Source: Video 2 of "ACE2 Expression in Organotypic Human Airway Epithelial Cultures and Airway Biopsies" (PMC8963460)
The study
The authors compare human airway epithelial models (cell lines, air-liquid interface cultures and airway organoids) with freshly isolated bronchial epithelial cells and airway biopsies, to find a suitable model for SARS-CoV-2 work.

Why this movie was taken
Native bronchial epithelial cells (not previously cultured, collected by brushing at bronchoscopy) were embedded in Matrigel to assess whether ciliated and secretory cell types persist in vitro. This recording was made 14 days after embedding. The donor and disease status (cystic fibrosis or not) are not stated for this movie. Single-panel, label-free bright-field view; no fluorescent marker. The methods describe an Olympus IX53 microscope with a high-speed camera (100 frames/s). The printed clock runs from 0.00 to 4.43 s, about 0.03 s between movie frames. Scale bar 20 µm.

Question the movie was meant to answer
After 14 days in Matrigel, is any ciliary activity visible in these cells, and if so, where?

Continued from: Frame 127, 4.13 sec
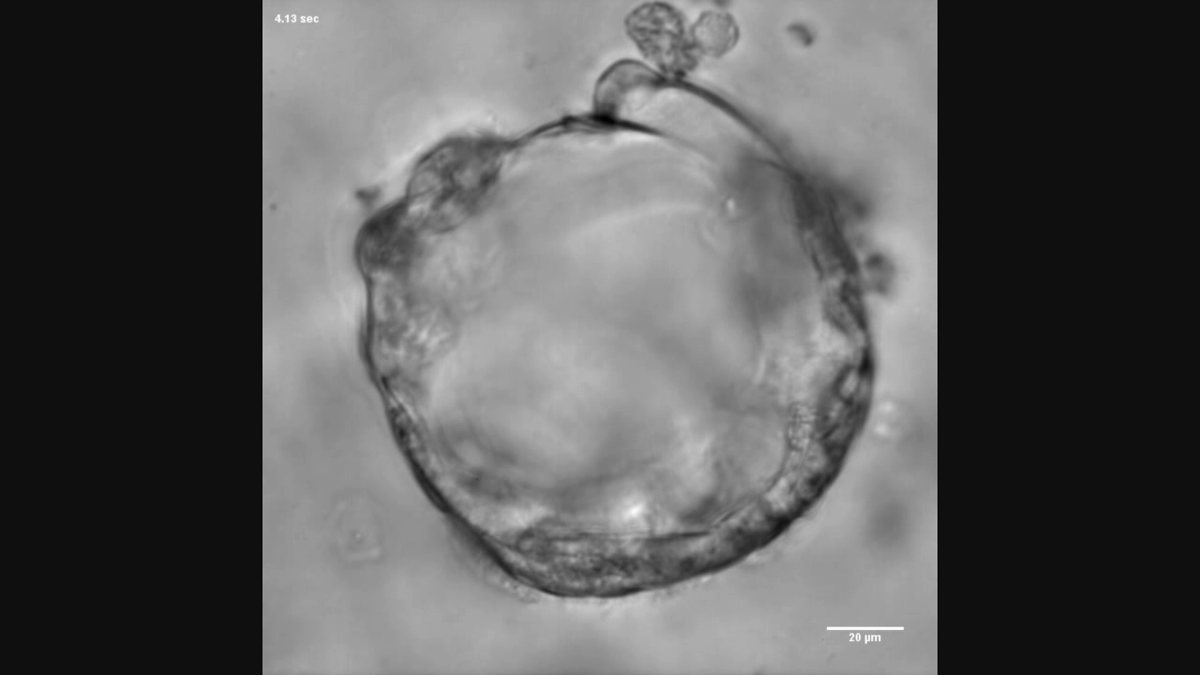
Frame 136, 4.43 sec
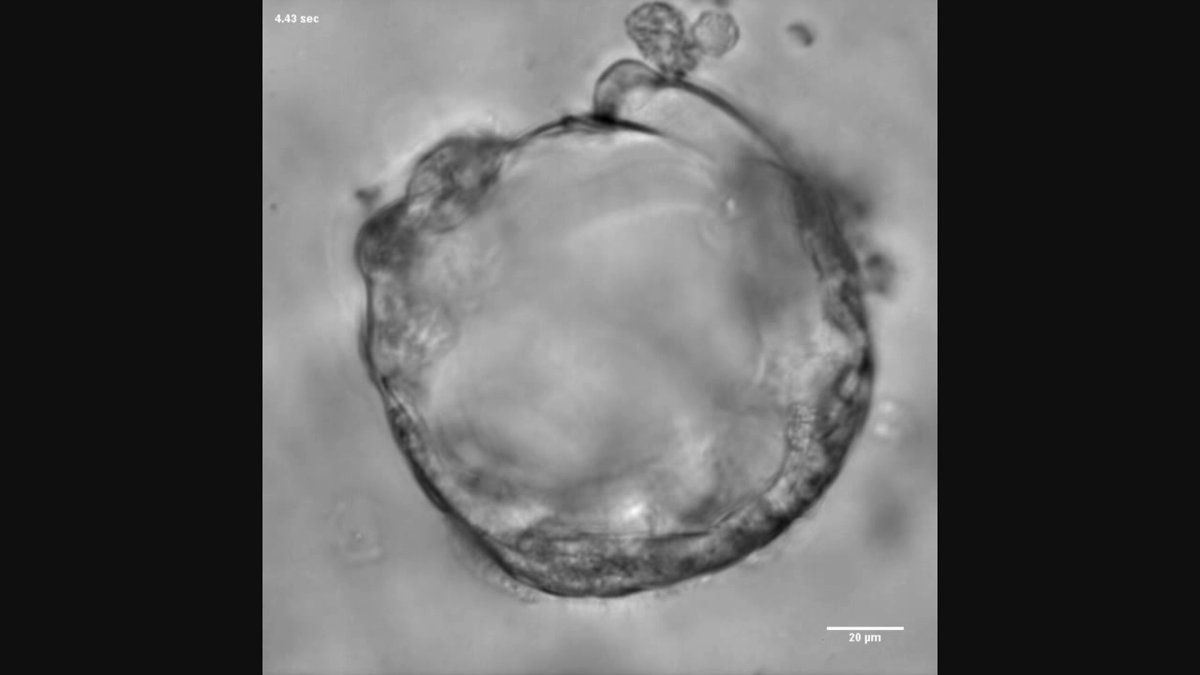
The cyst ends the recording as it began, with ciliary activity on the outer face of the thick-walled cells and the adjoining thinner flank, and no trend over 4.4 s. Between 4.13 and 4.43 s the fringe keeps its place and moves as strongly as before, both beneath the thickest cells and where the wall begins to thin, while the cell edge holds still. The luminal strand and border show no motion above background.

For the movie's question, the best-supported answer is yes: patchy, localized ciliary beating, directed outward at the gel and not visibly into the lumen. The strongest evidence is the sustained rhythm, about 7.4 cycles a second beneath the thickest cells and about 3 where the wall begins to thin. That would mean some cells retained or rebuilt motile axonemes, with apical surfaces facing outward there. Fine fibres or mucus carried along by the cilia may add to the slower motion. The full 100-frames-per-second recording could resolve the stroke and rule out undersampling of a faster beat, and acetylated tubulin staining could show whether the streaks are cilia.

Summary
The brushed bronchial cells have formed a closed cyst about 130 µm across. Its thick-walled cells carry beating cilia on their outer, matrix-facing side. In airway cilia, dynein uses ATP to slide axonemal microtubules and bend the shaft, which normally moves mucus over the apical surface. A short, hair-like fringe outside these cells moves from the first hundredths of a second to 4.43 s, about ten times above the background in the gel. The kymograph shows the change confined to a band about 5 µm deep directly outside the cell edge, while the wall, luminal side and more distant gel remain steady. The motion is rhythmic: about 7.4 cycles a second beneath the thickest cells, about 3 where the wall begins to thin, 4–5 in between, and a weaker 4 on the adjoining thinner flank. Imaging flicker or whole-cyst movement would give neither this confinement nor several rates side by side. The cyst neither contracted nor drifted, and activity showed no trend over 4.43 s. The luminal border and its dark strand did not move above background.

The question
Yes. After 14 days, ciliary beating is visible on the outer face of the thick-walled cells, strongest beneath the thickest part and continuing to where the wall begins to thin. The active stretch covers roughly 70 µm, about a sixth of the way around. The authors also describe this recording as beating cilia. The luminal face and the stretched opposite sheet show no convincing motion, although cilia out of focus cannot be excluded. At about 0.03 s per frame the faster beat is sampled about four times a cycle, so its stroke shape is not resolved and a much faster beat that only looks like 7.4 per second cannot be fully excluded. The first frames, only 0.01 s apart, change less than half as much as later ones, which favours the slower rate. Healthy brushed nasal spheroids beat about 9 times a second (PMC5364668). The movie does not identify secretory cells.

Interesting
First, the cilia face the gel, whereas most airway organoids in Matrigel enclose their apical side (PMC10762242). The authors' recording of a spheroid 48 h after embedding the same kind of cells already shows a fringe beating all along much of its outside. So the outward polarity was probably present when brushed sheets closed up and kept for two weeks, as in nasal brushings (PMC5364668). I am confident of the motion's location, and fairly confident of the polarity. Acetylated tubulin, ZO-1 and integrin β4 staining would test it.

Second, the moving band is narrow and the gel beyond it is steady, so cilia may beat within a thin liquid gap. At 48 h loose particles shift about around the other spheroid, which fits a liquid space there. Secreted fluid or loosened matrix could create it. This is a guess for the present cyst; fluorescent dextran, labelled laminin and small tracer beads would show the gap and any flow.

Third, neighbouring stretches beat at different rates. The slower one may be loaded by gel or mucus, may be less healthy, or may be passive material dragged by cilia. The rates are clear, but the cause is uncertain. Recording at 100 frames per second before and after loosening the matrix would separate load from an intrinsic difference, and FOXJ1, KRT5 and MUC5AC staining would show whether ciliated cells occupy only this patch of an otherwise thin wall.

